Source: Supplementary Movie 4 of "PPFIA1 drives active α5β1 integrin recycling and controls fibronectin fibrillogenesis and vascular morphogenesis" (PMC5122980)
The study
The authors study PPFIA1 (liprin-alpha1), integrin traffic and fibronectin in cultured human endothelial cells, and test what loss of the protein does to the cardiovascular system of living zebrafish embryos by injecting a translation-blocking morpholino (MO-ppfia1) into one-cell-stage eggs.

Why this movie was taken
It is one of two live recordings of the same MO-ppfia1 injected Tg(kdrl:EGFP) embryo at 48 hours post-fertilisation, made to look at its heart. This line expresses EGFP in endothelial cells. The caption calls this movie phase contrast and its companion confocal fluorescence. The frames are a single greyscale panel with bright areas on a dim view of the embryo, so some EGFP signal may be included, or the two files may be swapped; this is unsure. There are 16 frames, with no printed clock, label or scale bar; frame interval and scale are not given. No control embryo is shown.

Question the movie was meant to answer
Does the heart of this morpholino-injected embryo move during the recording, and if so, how?

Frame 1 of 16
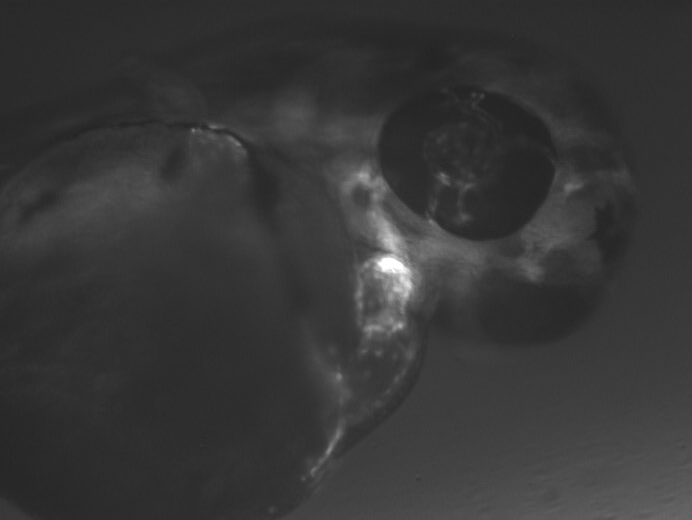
The zebrafish heart at 48 hours is normally a two-chambered pump. Pacemaker cells at the venous pole start each beat, the atrium contracts and pushes blood through the atrioventricular canal, and the ventricle then ejects it through the outflow tract toward the pharyngeal arch arteries. Myocardium supplies the force, while the endocardium, a specialised endothelium, lines the lumen and follows the wall.

That lining is probably what we see here. Bright vessels in the dark eye and a speckled outline inside the heart fit kdrl:EGFP better than phase contrast alone. The brightly lined chamber beneath the eye is probably the ventricle, its most intense end meeting the outflow tract. A bright band at its opposite end probably marks the atrioventricular canal, and the dimmer, sparsely outlined chamber beyond it, reaching along the yolk, the atrium.

The embryo has therefore built a lined heart with distinguishable chambers despite the morpholino. The chambers lie almost in line, which could reflect weak looping, but a side view without a control cannot settle that. The ventricular lining encloses a darker lumen, so the chamber is not fully collapsed. One frame cannot show whether it is beating; the test is whether the walls move, and whether atrium and ventricle alternate.

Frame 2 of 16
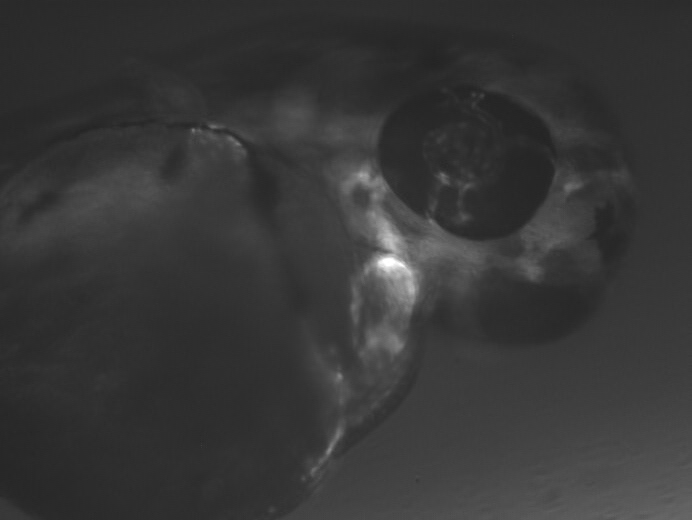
The heart is moving. Between these frames the ventricle has gone from a contracted to a filled state, while the atrium appears to have emptied. The ventricular lining is now about a fifth wider and a quarter longer, and its coarse speckles have smoothed out, as expected if bunched endocardial cells are stretched over a relaxing wall, though motion blur adds to this. The outflow end stays anchored, so most of the lengthening comes from the atrioventricular canal shifting toward the atrium.

The atrial outline has become fainter and seems drawn inward, leaving a darker gap beneath the pericardial wall. Opposite changes in the two chambers fit atrial contraction filling a relaxed ventricle. The eye vessels and yolk stay put, so this is heart movement rather than drift of the embryo.

The myocardium is therefore probably active and the chambers coupled, despite the morpholino. Blood cells are not resolved, so forward flow is inferred, and rhythm needs repeated cycles.

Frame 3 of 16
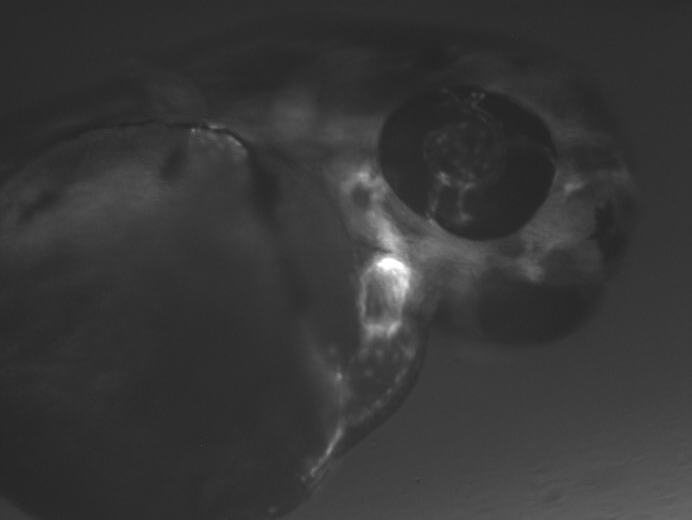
The ventricle has contracted while the atrium has refilled, so the heart has reversed the exchange seen one frame earlier. The ventricular lining is about a quarter narrower and a fifth shorter. The outflow end holds still while the atrioventricular canal is pulled toward it, so the myocardium is shortening the chamber lengthwise as well as squeezing it. The endocardium looks brighter and sharper, especially at the canal, probably because its cells are crowded together and the wall is moving slowly near the end of contraction. A dark lumen remains, so emptying looks incomplete in this view.

The atrium's speckled outline is again spread out beneath the pericardial wall, as expected for spaced endocardial cells over a relaxed, filled chamber. The canal's retreat lengthens the atrium and may help draw in venous blood.

This return toward the frame 1 state supports alternating, coupled chambers. With the frame interval unknown, rate cannot be judged, and beats could be missed between frames.

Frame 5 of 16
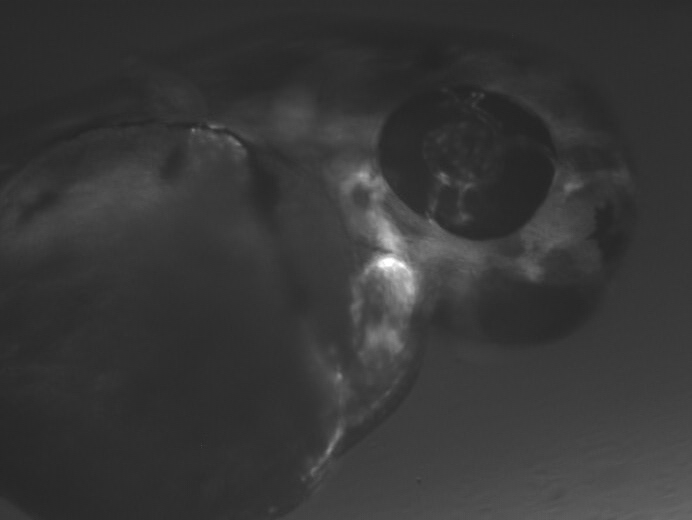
The ventricle is filling again, and this time the relaxation seems to come in two steps. The chamber first widens by roughly 15% while the atrioventricular canal stays almost where contraction left it. It then widens further and lengthens by about a fifth as the canal moves toward the atrium, with the outflow end still anchored. Early in this sequence the atrial endocardial speckles draw together near the canal and away from the pericardial wall, and they later fade. The atrium is therefore probably already contracting, pushing blood into the relaxing ventricle and pulling the canal toward itself, which stretches the ventricle lengthwise.

The canal lining changes from a sharp band to a broad, smeared patch. Its endocardium may be spreading as the canal opens, but fast motion would blur it in the same way.

This second filling, close to the frame 2 state, makes repeated, coupled beating more likely than a single twitch. The two-step order assumes these frames belong to one beat.

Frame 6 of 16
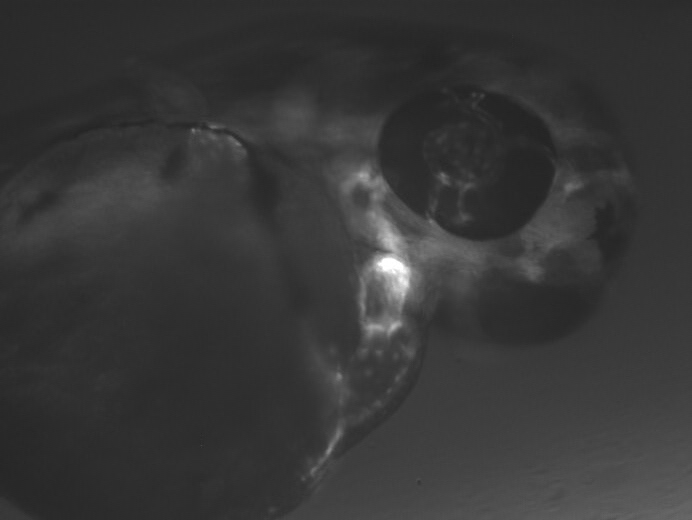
The ventricle has contracted again and the atrium has refilled, so the heart repeats the exchange seen at frame 3. The ventricular lining is about a quarter narrower and a fifth shorter, and the canal is again drawn toward the anchored outflow end. Return to nearly the same shape supports organised, repeated contraction of the myocardium despite the morpholino.

The canal endocardium has changed from a broad patch to two sharp segments meeting at a notch. These may be opposing sides of the canal brought together as ventricular pressure rises. In normal embryos of this age, before valve leaflets form, blood still runs back through the canal for part of each beat (PMC2773122), so apposed walls would not guarantee a seal. Closure itself, or any leak, cannot be seen.

The atrial speckles are again separate, probably single endocardial cells spaced over a stretched wall. Their outer row has sharpened but lies at nearly the same distance from the pericardial wall as in the last frame, so this part of the lining had probably already moved back out. The ventricle keeps a dark lumen, so it again seems to empty only partly. Short ventricles at frames 1, 3 and 6 are unevenly spaced, but frame 1 was clearly wider than the other two, so it probably caught a different moment of the beat rather than an irregular one.

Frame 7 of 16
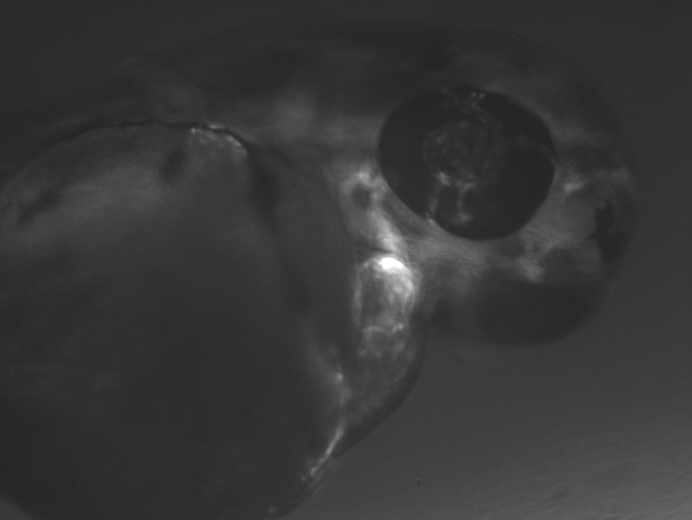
The ventricle is relaxing and the atrium has probably begun to contract, so the heart is early in another filling phase. The ventricular lining has widened by nearly a third and its coarse bright patches have thinned into finer strands, as expected if endocardial cells spread over a relaxing wall. The atrioventricular canal band has barely moved, so widening again appears without much lengthening. This repeats the first step described at frame 5 and makes a two-step filling more likely, although a ventricle caught partway into contraction could look similar.

The atrial endocardium has gathered into a narrower, hazier outline below the canal, and its outer row has faded, leaving a wider dark gap beneath the pericardial wall. Atrial contraction would draw the lining inward this way, with motion blur adding to the haze. The canal band is dimmer, but its two segments and shallow notch remain. A faint haze now lies on its atrial side, so the exposure may span the moment when the canal starts to move. Whether blood is crossing it cannot be seen.

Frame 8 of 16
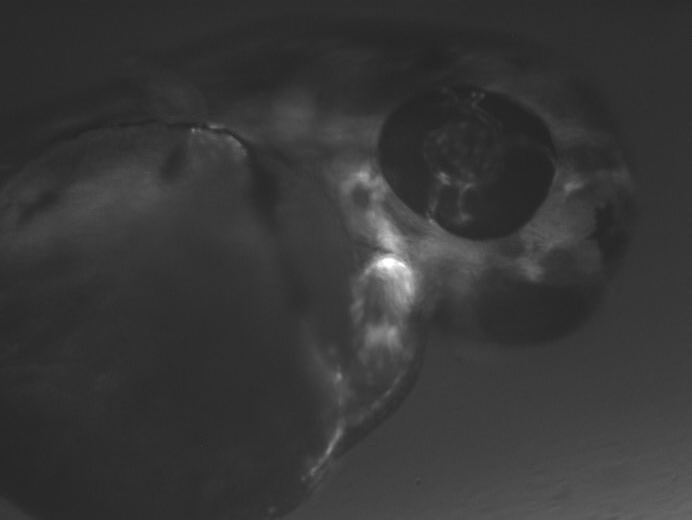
The heart has passed peak filling between frames: the ventricle is probably starting to contract, and the atrium has begun to refill. The atrium gives the clearest sign. Its lining, drawn inward along the venous half one frame earlier, now lies back out near the pericardial wall as a sharp, nearly continuous line, probably a row of endocardial cells streaked along the wall by movement.

The ventricle is still wide and long. Its canal is a broad, smeared band about a tenth of a ventricle length further toward the atrium than at frame 7, while the outflow end stays fixed. Atrial contraction probably pushed the canal at least this far in the unseen interval, and the lengthwise streaks in the yolk-side lining fit a chamber now shortening.

Frames 2, 5 and 8 support this order. Across them the canal lies progressively closer to the outflow end and the outer atrial line grows sharper, as if each caught a slightly later moment after peak filling. Blur does not give direction, so this frame alone could also be late filling.

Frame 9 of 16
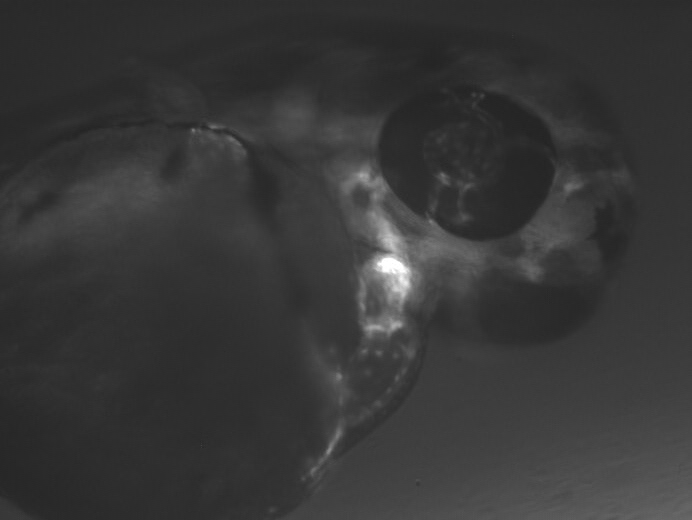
The ventricle has contracted again and the atrium has refilled, completing a third exchange like those ending at frames 3 and 6. The ventricular lining is about a fifth narrower and slightly over a tenth shorter. Its outflow end stays anchored while the atrioventricular canal is drawn toward it, so the myocardium is again shortening the chamber as well as squeezing it. The canal endocardium has returned to two sharp segments with a notch, and a dark lumen still suggests incomplete emptying.

The atrial lining has resolved into spaced dots, with a row just beyond the canal and another closer to the pericardial wall. Each dot is probably the thick, nucleus-containing part of an endocardial cell, where EGFP is concentrated, while its thin edges stretch over the filled atrium.

Contracted states at frames 3, 6 and 9 are evenly spaced, weakening the hint of irregularity from frame 6. Regular rhythm is plausible, but beats missed between frames could give the same pattern.

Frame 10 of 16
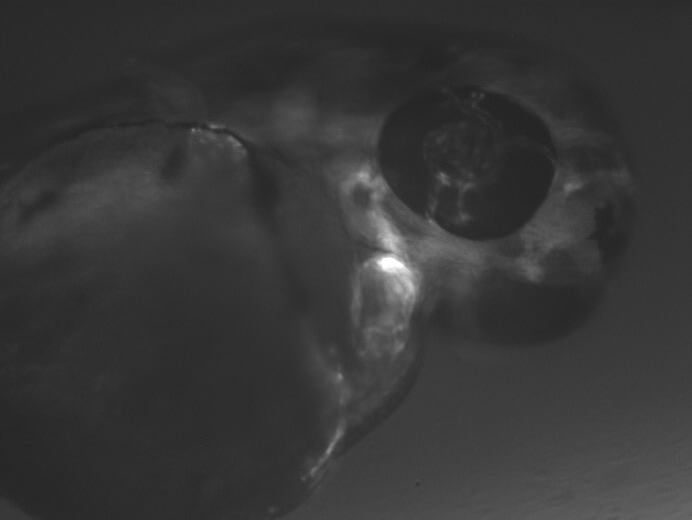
The heart has begun another filling phase, with the ventricle relaxed and the atrium probably contracting or already largely emptied. The ventricular lining is about 30% wider, and its coarse bright patches have spread into fine lengthwise strands, as expected for endocardial cells stretched over a relaxing wall. The outflow end stays anchored while the opposite rim reaches roughly a quarter further toward the atrium, so the canal has probably been drawn that way. A faint two-part band remains where the closed canal lay; it could be endocardium that has not moved, or an image of the earlier position carried over by exposure or frame blending, which makes the lengthening less certain.

The atrial dots have dissolved into a faint haze and a wider dark gap lies beneath the pericardial wall, fitting inward movement of the lining.

One frame after contraction, filling looks further along than at frame 7. Sampling may be drifting relative to the beat, so this does not imply arrhythmia, nor does it test two-step filling.

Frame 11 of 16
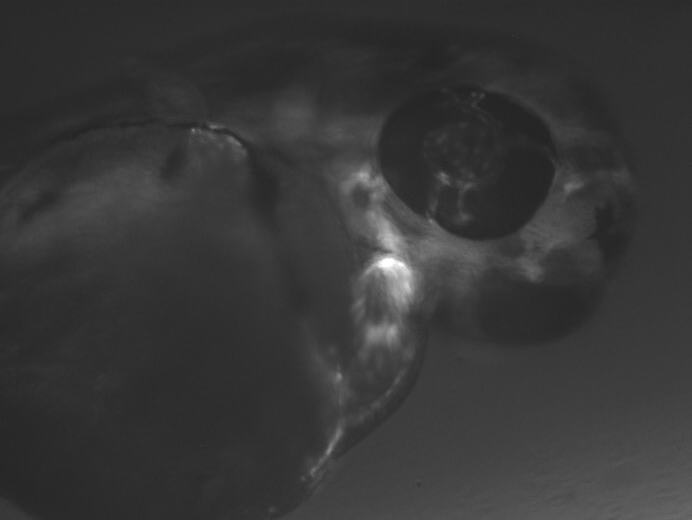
The ventricle has probably started to contract, with the atrium beginning to refill. The endocardium that reached toward the atrium in the last frame is gone, and the lining now ends at a bright two-part canal band, roughly 15% closer to the anchored outflow end. The ventricle is only slightly narrower, and its yolk-side lining is drawn into lengthwise streaks, as expected if the myocardium is shortening the chamber quickly along its long axis. Motion blur also widens the outline, so any squeeze is hard to measure.

The atrial lining has changed from haze to a sharp line just inside the pericardial wall, and so has moved outward again. The line is probably a row of endocardial cells smeared as they slide along the wall, perhaps pulled by the canal, while their distance from the wall changes little.

Frame 8 looked much the same, with the canal slightly nearer the atrium, so frame 11 probably shows the same early contraction a little further on. Similar states three frames apart, slightly advanced, fit a steady beat sampled at a drifting phase, though not uniquely.

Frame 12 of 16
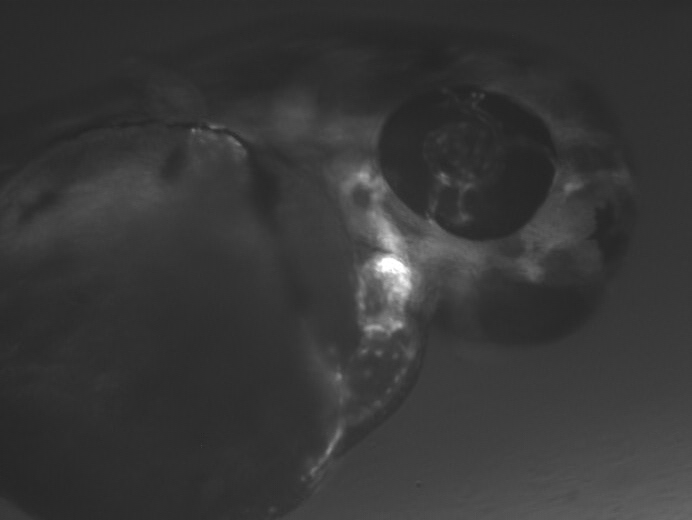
The ventricle has contracted and the atrium has refilled. The ventricular lining is about a tenth narrower, and the atrioventricular canal has moved slightly closer to the anchored outflow end. This completes the shortening inferred at frame 11. The canal endocardium again forms two sharp segments meeting at a notch, and a dark lumen still suggests incomplete emptying.

The canal sits where it did at frames 3, 6 and 9, but the ventricle is about 10% wider than at frames 3 and 6 and its canal band is still sharp. The myocardium has therefore probably passed its tightest squeeze and begun to relax sideways, before the canal moves back toward the atrium.

The atrial endocardium has resolved into separate dots, with a row just beyond the canal and another inside the pericardial wall. That outer row lies nearly where the continuous line was one frame earlier, as expected if the line was these same cells in motion, now nearly at rest over a filled atrium.

The contracted phase has now recurred at frames 3, 6, 9 and 12, strengthening the case for steady, coupled beating, although the sampling still gives no true rate.

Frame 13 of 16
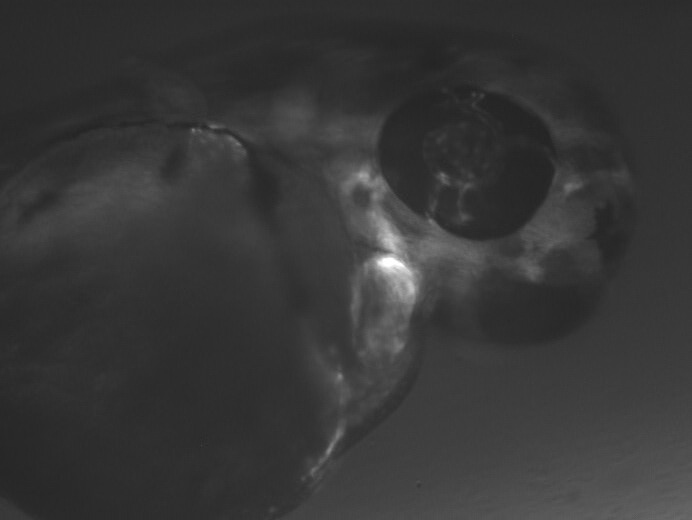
The ventricle has filled again and the atrium has largely emptied, so the heart has entered another filling phase after the contracted states at frames 3, 6, 9 and 12. The ventricular lining is about a quarter wider and a quarter longer, with its outflow end still anchored. Its bright clumps have become smooth strands, as expected for endocardium stretched over relaxing myocardium, with some motion blur.

The sharp canal band is replaced by a diffuse, patchy rim well toward the atrium. The canal is probably open and pulled that way by atrial contraction, although opening itself is not resolved. The atrial dots have merged into haze and withdrawn from the pericardial wall.

No band remains at the old canal position, so the lengthening doubted at frame 10 is probably real. Frames 7, 10 and 13 show progressively fuller filling, consistent with a regular beat sampled at a drifting phase. Together with the widening at frames 4 and 12, where the canal had not moved, this favours a ventricle that first relaxes sideways and then lengthens as the atrium contracts. Filling by ventricular suction followed by atrial contraction is described in normal zebrafish embryos (PMC2773122). The lingering bands at frames 7 and 10 are probably exposures spanning the canal's move.

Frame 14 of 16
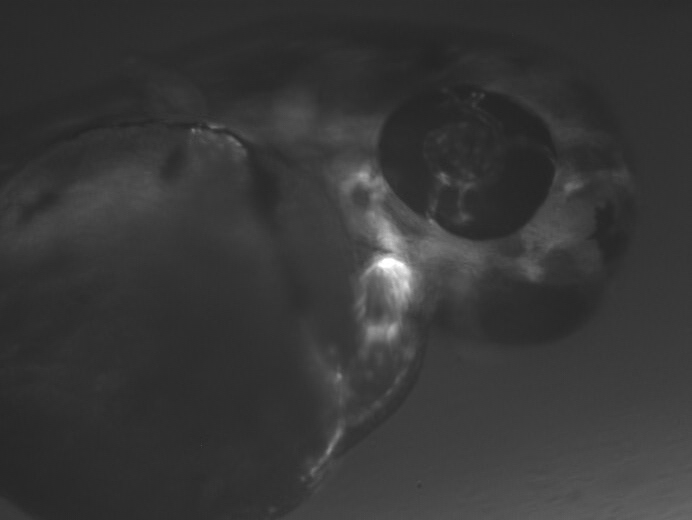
The ventricle is contracting and the atrium is refilling, so this filling phase has given way to ejection, although outflow itself cannot be seen. The ventricular lining is about a fifth narrower and slightly over a tenth shorter, its outflow end still anchored. The diffuse rim has become a compact two-part canal band much closer to that end, probably as the myocardium pulls the canal along and crowds its endocardial cells together.

The contraction is probably unfinished, since the ventricle is still wider and longer than at frames 3 and 6. The yolk-side endocardium is drawn into slanted streaks, and the atrial dots just beyond the canal are stretched lengthwise, as expected if the shortening ventricle is still dragging both. The outer atrial row has reappeared inside the pericardial wall as a beaded line, between the smooth line of frame 11 and the separate dots of frame 12.

Frames 8, 11 and 14 thus catch successively later contraction, with narrowing now clearer. This supports steady, coupled beating sampled at a drifting phase.

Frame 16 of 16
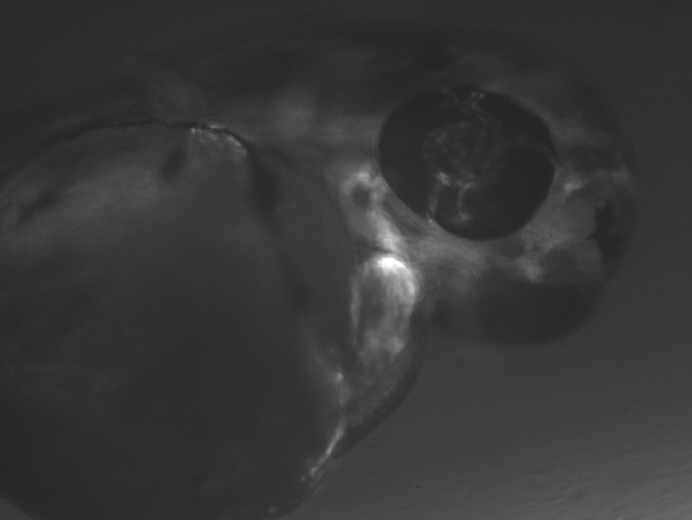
The ventricle finished contracting, began to relax and then filled again, so the heart is still cycling as the recording ends. At frame 15 the atrioventricular canal lay slightly closer to the anchored outflow end, and its endocardium had sharpened into a notched band. The ventricle was no narrower than at frame 14 and wider than at frames 3 and 6, so its tightest squeeze probably fell between frames and the myocardium was already relaxing sideways with the canal still held. Separate atrial dots showed the atrium refilled.

The ventricular lining is now about a fifth wider and a quarter longer. Its canal end is a diffuse, patchy rim extended toward the atrium, while the atrial cells have merged into haze away from the pericardial wall. Atrial contraction is probably filling the relaxed ventricle, as at frame 13.

The contracted phase at frames 3, 6, 9, 12 and 15 answers the question: this embryo's heart beats repeatedly, with alternating chambers, despite the morpholino. Every frame fits one repeating cycle sampled at a slowly drifting phase, so the rhythm is steady over this recording. Without timing, visible blood flow or a control, normal rate, output and looping remain untested.

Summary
This zebrafish heart works as two chambers in series: myocardium drives the walls, and the endocardium, probably seen through kdrl:EGFP, follows them. Times are frame numbers because the interval is unknown. The ventricle was short at frame 1, filled at frame 2, and contracted again at frame 3. The contracted phase recurred at frames 6, 9, 12 and 15, with filling between, most fully at frames 2, 5, 10, 13 and 16. From its narrowest (frames 3 and 6) to its fullest, the ventricular lining became about a third wider and a quarter longer. The outflow end stayed anchored while the atrioventricular canal moved toward the atrium, then back during contraction. Atrial endocardium did the opposite, drawing inward as the ventricle filled and spreading into separate dots as it contracted. Frames 8, 11 and 14 probably caught contraction under way, at successively later moments.

Every third frame shows nearly the same state, slightly advanced, and all 16 frames fall on one closed cycle. Read in that order, atrial emptying begins toward the venous end and spreads to the canal, as expected for normal conduction. The ventricle then narrows and shortens together, widens while the canal is still held (frames 12, 15, 1 and 4), and lengthens only as the atrium empties (frames 7, 10 and 13).

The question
Yes, the heart moves: it beats repeatedly and steadily, and its two chambers alternate. The contracted ventricle at frames 3, 6, 9, 12 and 15, set against the filled ventricle at frames 2, 5, 10, 13 and 16, shows this clearly, while the eye and yolk stay still. If no whole beats were missed, the heart beat about once every 2.8 frames, a little over five beats in all. Missed beats would change that count but not the steadiness. The movie answers the question clearly for motion and rhythm, and well for alternation, though atrial walls blur during filling. It answers only partly how well the heart works, because blood flow and true time are not visible. The companion recording of this embryo shows the same repeating motion and is captioned as normal beating, but neither movie includes a control, so they cannot show whether PPFIA1 loss alters rate, output or shape.

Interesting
The canal moves like a piston between chambers, and atrial cells slide along the wall toward it as the ventricle shortens, so ventricular shortening may help refill the atrium. The motion is certain; its contribution to filling is a guess. High-speed imaging with labelled red cells could compare canal displacement with atrial inflow.

The ventricle seems to fill in two steps, widening first and lengthening with atrial contraction. Suction followed by atrial filling is described in normal embryos (PMC2773122). I am fairly sure of the order, which is pieced together from several beats; faster imaging with short exposures would test it.

Ventricular endocardium looks dense and bright, while atrial endocardium appears as spaced dots. This could mean larger, thinner atrial cells, different EGFP levels, or focal depth. Nuclear and membrane endothelial reporters, imaged in 3D in arrested morphant and control hearts, would separate these.

The contracted canal shows two segments meeting at a notch (frames 6, 9, 12 and 15), and the chambers lie nearly in line. The notch may be apposed canal walls, though backflow is normal before leaflets form (PMC2773122). The alignment may reflect weak looping, which could relate to fibronectin, needed for cardiac cells to reach the midline and build the heart tube (PMC12212883). I am moderately sure of the notch and unsure of looping. Frontal views, flow imaging, a ppfia1 mutant and mRNA rescue would test both.

